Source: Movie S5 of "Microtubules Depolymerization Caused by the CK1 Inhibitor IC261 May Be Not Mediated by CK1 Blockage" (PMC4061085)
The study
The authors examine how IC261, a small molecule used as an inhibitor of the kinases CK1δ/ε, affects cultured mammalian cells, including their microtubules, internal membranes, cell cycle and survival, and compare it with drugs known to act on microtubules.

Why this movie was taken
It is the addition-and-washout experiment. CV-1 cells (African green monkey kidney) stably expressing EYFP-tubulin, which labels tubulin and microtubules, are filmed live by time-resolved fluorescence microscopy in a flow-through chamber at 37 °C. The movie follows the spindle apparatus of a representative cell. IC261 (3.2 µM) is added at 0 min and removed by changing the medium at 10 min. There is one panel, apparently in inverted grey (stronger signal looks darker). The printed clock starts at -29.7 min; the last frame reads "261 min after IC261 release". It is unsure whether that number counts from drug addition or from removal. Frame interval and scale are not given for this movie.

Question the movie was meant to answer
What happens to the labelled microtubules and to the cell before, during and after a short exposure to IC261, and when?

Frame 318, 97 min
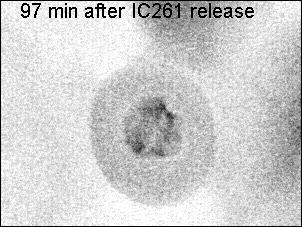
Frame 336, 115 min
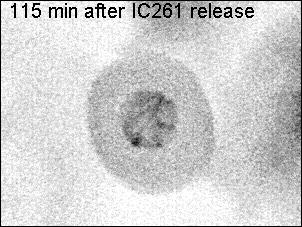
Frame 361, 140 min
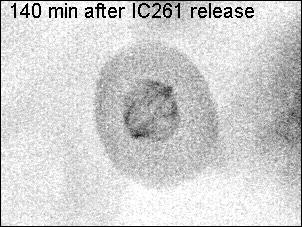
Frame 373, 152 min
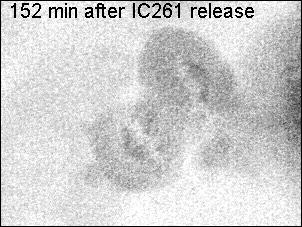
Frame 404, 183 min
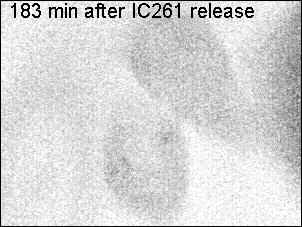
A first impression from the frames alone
Anaphase follows the second refocusing into two poles by about 15-20 min, although a similar earlier bipole did not lead to anaphase. Seen: the spindle is recognisably bipolar from about 47 min on the first clock to beyond 60 min without anaphase, then loses pole focus. One focus dominates each end again by about 128 min after release, and the poles start to separate at about 145 min. Known: in other vertebrate cells anaphase comes roughly 20 min after the last kinetochore attaches. Inference: the second refocusing may mark final attachment, while the first bipole was outwardly similar but incompletely attached. The hour of splitting and closing would then be part of error correction and not simple decay. One cell cannot establish this.

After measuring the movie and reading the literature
Spindle looks two-poled repeatedly before dividing
In the one cell filmed after the drug was washed out, the spindle looked two-poled early, then rounder with a split end, then modestly two-poled again about 15 minutes before dividing; but how long before depends on how the poles are counted, and drug-free cells also became rounder without dividing, so a link to final chromosome attachment is untested.

The decisive tests cannot be run: this film has no chromosome, kinetochore or checkpoint marker, no depth, and one cell. One test that could be run weakened the claim. The date of the second refocusing depends on how foci are counted: by a 0.7 threshold the spindle is clean at 108-117 and 126-138 min after release but split at 120-123 and again at 141-144; by 0.8 it is clean from 108 onward. Only one of three clean periods was followed by anaphase within 20 min, and equally large steps in outline occur earlier without division.

What is seen: after a ten-minute IC261 pulse, two opposite foci dominate from about 10-15 min after release until about 67 min, earlier than the first reader stated, with no anaphase. The spindle then turns about 30 degrees, its aspect ratio falls from about 1.7 to 1.3, and its upper end shows two near-equal foci at 82-97 min. Aspect ratio, length and focus separation step up slightly at 128-130 min, and the poles separate at 144-145 min, a 14-17 min delay by those measures. The second bipole is blunter than the first and keeps a side focus.

What is untested: why. Final attachment is possible. But 4 of 7 drug-free cells with two ends also rounded or lost pole focus without anaphase, including this cell before drug (1.61 to 1.17), two in Movie S4 (2.22 to about 1.1; 2.65 to 1.56) and one in S3 by eye. The other three kept two ends, so this is not universal. None of the seven reached anaphase in its drug-free view; a DMSO cell stayed two-ended for over 40 min. In these cells a two-poled outline did not forecast anaphase. Turning, tilt, rounding and some true splitting probably combine (inference).

The paper reports restoration within 20 min and division 140 min after removal. Figure 5A skips 60-140 min and Figure 5B ends early, so the split interval is not reported in the passages and figures read. The nearest paper opened, PMC3149067, describes rotation then extra poles in HeLa cells held in metaphase; PMC2719800 describes poles merging before bipolar anaphase. What remains new is one cell's sequence after IC261 washout, including return to two poles.

Verdict: partly confirmed, modest, cause unknown. Many washed-out cells in three dimensions with a Mad1 or Mad2 marker would decide.

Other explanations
1. Second refocusing marks final kinetochore attachment and the split hour is error correction (the reader's view), about 12%. For: steps at rel 128-130, anaphase 14-17 min later; a delay of that order is expected after last attachment (established knowledge; original not read). Against: no marker; n = 1; delay is 17 to 37 min by choice of focus threshold and split again at rel 141-144; 1 of 3 clean two-focus periods led to anaphase within 20 min.

2. Refocusing is an early part of commitment to anaphase (rising APC/C activity), about 10%. For: mid/ends falls at rel 136 and extent grows gradually. Against: timing cannot separate it from 1.

3. Damage from long metaphase (cohesion fatigue, centriole disengagement) or light stress, about 13%. For: rotation then extra poles is the order seen in 5 of 6 HeLa cells where rotation was clear (PMC3149067); drug-free cells here also round. Against: this cell divided in two; defects there came 60-344 min after scattering; the paper says most DMSO cells finish in about 60 min.

4. Focus, exposure or splice artefact, about 5%. Brightness changes at frame 271, but the bipole persists across it and is lost some 10-20 min later.

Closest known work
Nearest: PMC3149067 (passages opened): HeLa cells held in metaphase lose cohesion, spindles rotate, then extra poles appear. Same: rotation then extra foci from an established bipole. Differs: chromosomes imaged, different arrest, scattering first; here two poles return and the cell divides.
PMC2719800 (passages opened): multipolar cancer cells bring poles together before bipolar anaphase; cites doubled time to anaphase in multipolar RPE1 cells. Differs: extra centrosomes, no drug pulse, no earlier bipole.
PMC4169584 (passages opened): checkpoint re-activated in metaphase by MAD1; no pole data.
PMC9200292 (passages opened): FQI1 arrest with multi-asters reverses on removal; no refocusing-to-anaphase timing in passages read.
PMC4061085 (opened): source.
Left as new: only the single-cell sequence bipole, split, weaker bipole, anaphase after IC261 washout.

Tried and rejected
Needed tests that cannot be run: attachment or checkpoint state (no marker), tilt (no z-stack), repeat (no second washout cell). Test run and unfavourable: threshold and false-step check, described first in the observation. First mask segmentation broke up at clock 35-46 min; replaced by moment and sector measures. Focus-peak distance alone is noisy. No duplicates; one new acquisition at 270/271. Control movies are other fields and gains, so AR was compared only within a cell. Papers: the original 20-23 min attachment-to-anaphase work was searched for, not returned, not read. Nocodazole-washout searches gave no direct match; limited search.

